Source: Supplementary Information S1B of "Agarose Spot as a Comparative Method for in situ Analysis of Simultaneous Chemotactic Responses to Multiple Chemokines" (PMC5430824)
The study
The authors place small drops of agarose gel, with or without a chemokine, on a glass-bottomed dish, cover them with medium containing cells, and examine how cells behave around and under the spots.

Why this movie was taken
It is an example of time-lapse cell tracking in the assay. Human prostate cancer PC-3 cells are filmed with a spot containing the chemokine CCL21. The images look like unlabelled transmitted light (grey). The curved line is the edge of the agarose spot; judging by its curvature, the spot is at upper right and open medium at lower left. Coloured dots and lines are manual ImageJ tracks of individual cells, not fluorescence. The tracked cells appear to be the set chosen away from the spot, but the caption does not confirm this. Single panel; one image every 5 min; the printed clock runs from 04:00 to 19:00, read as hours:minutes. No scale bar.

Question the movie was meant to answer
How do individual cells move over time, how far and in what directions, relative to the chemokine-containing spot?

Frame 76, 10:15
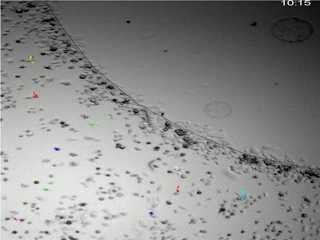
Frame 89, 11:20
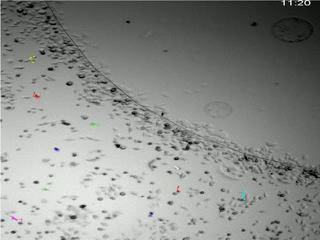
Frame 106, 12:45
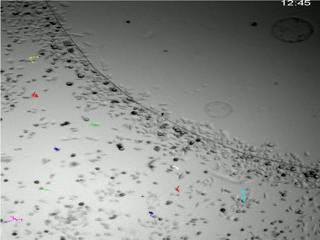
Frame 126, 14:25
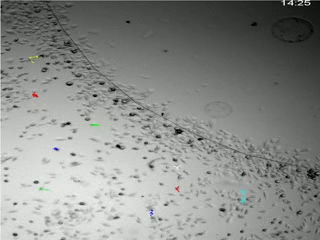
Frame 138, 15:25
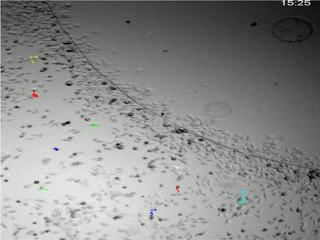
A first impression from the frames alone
Cells inside the spot look uniformly pale and flat, while dark rounded cells and clusters stay outside. From 10:15 onward the fringe consists of low-relief, pale, flattened outlines, and I see no convincing dark, rounded cell or knot within it. Dark compact cells and contracting clusters recur right up to the boundary on the outside. During the focus shift at 15:30 the round cells outside change contrast strongly, while the fringe changes little, as thin cells would. This supports crawling beneath the agarose rather than over it. It also suggests that the gap prevents rounding and clustering, or admits only cells that have already spread. If rounding is physically blocked, mitosis under the gel could be abnormal. Darker illumination over the gel is a competing explanation.

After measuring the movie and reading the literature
Dark round cells stay outside the gel spot
In one filmed stretch of gel edge, cancer cells that have entered an agarose drop's area look pale and spread while nearly all dark compact cells and clumps stay outside; why this happens, and whether the gel stops cells rounding up or dividing, is untested.

Untested first: no cell was followed across the edge, no height was measured, the outside comparison was not limited to attached cells, and no chemokine-free movie exists. The cause of the difference is therefore inferred; the difference itself is seen.

In this one field, 3 dark-object tracks were found 4-20 px inside the edge against 124 in the matching outside band and 39 further out, from frame 76 onward. Per frame, 0.0-0.6 compact dark objects lay inside against 33 falling to 17 outside; at the strictest threshold none lay inside in 106 frames. Dim light is not the reason: dark cells copied onto the gel region were recovered in 320 of 324 trials, and pale cells have equal bright relief on both sides.

Several results limit the claim. A small dark body and an elongated dark streak do occur inside, and the inside count rises with time. At a mild threshold the fringe has about as many dark pixels as the ground 20-60 px outside (6.4% and 7.6%). So the contrast concerns the darkest compact objects. Stills of other spots in Fig. 3B and C show compact, round-looking cells inside, so "uniformly pale and flat" should not be extended beyond this field. The focus shift does not help: pale cells change equally on both sides. That cells crawl beneath the gel is the authors' statement, not something these pixels prove.

I favour sorting at the edge, about 60%. Loose and clumped cells pile against the gel wall, with dark material peaking a few pixels outside; spread, attached cells, which also exist outside, can enter. Flattening by agarose is established in Dictyostelium but unmeasured here.

That the gel blocks rounding after entry is possible but weak. One transient dark event occurred inside against about 9-17 expected for equal cell area, but outside events include clumps. Serum was cut to 0.1% to stop proliferation, and a soft gel left mitotic timing unchanged in MCF10A cells. Abnormal mitosis is untested.

S1A and S1C are the same recording, so there is no independent repeat. Fig. 4 prints this field and shows the contrast without comment. The nearest paper is PMC7007555; what remains new is a count on one spot edge, an ordinary property of under-agarose assays.

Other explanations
1. The gel blocks rounding or clustering after entry: about 13%. For: 1 transient dark event inside against about 9 (20-36 px rate) or 17 (adjacent rate) expected for equal cell area (computed). Against: the outside events include clumps and loose cells; Methods switch to 0.1% serum at 4 h to prevent proliferation; the gel is about 0.45% agarose (calculated), expected to be soft; MCF10A mitotic timing was unchanged under a soft (about 5 kPa) gel; compact cells inside spots in Fig. 3B and C. The needed test, following attached cells through rounding on each side, cannot be run at this resolution.
2. Chemokine-driven or simply longer spreading of the cells that entered: about 12%. No control movie; almost no cells enter the control spot in Fig. 3D, so it cannot be separated from confinement.
3. Different focal plane of the fringe: about 8%. For: dark contrast depends strongly on focus. Against: the fringe keeps relief, and the difference holds before and after the shift.
4. Dim illumination or lost contrast over the gel: about 3%. Against: 320/324 paste recovery and equal relief.
5. Cells crawl over the gel: about 4%. Against: authors' description; mammalian cells adhere poorly to bare agarose (established knowledge). Not excluded by these pixels.

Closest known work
Nearest opened: PMC7007555. Dictyostelium moving under 0.5% agarose are compressed; 400 Pa added load lowers height from 7 to 3 µm. Same: soft agarose flattens migrating cells. Differs: organism, and height measured. What is left as new is only the count here: 3 versus 124 dark tracks on the two sides of one PC-3 spot edge.
PMC7565140 (opened): agarose overlay as a routine way to flatten Dictyostelium; cells under it can still divide.
PMC7063569 (opened): MCF10A under polyacrylamide; stiff gel delays mitosis and breaks spindles, soft gel does not change timing. Already publishes the kind of mitotic consequence the first reader proposed.
PMC4309520 (opened): same assay with EGF, MDA-MB-231 and PDAC cells invading beneath spots, cell elongation measured; no inside-outside rounding comparison in the passages read.
PMC10605981 (opened): agarose spot with prostate lines; PMC3408495 (opened): breast cancer under-agarose; no rounding comparison in the passages read of either.
PMC4696517 and PMC7423972: abstracts only, rounding against confinement.

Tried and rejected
Illumination as the cause: rejected by flat-fielding and 320/324 paste recovery. Contrast loss over gel: rejected by equal bright relief and fully dark debris. Focus shift as proof of thin cells under the gel: not discriminating. S1A and S1C as replicates: same field. Transient dark events as mitoses: not accepted; resolution too low and clumps contaminate. Frozen or duplicated frames: none (smallest frame difference 1.78 grey levels); large jumps only in frames 1-5 and 138-140. A mild threshold (0.8) does not separate the fringe from cells 20-60 px outside.

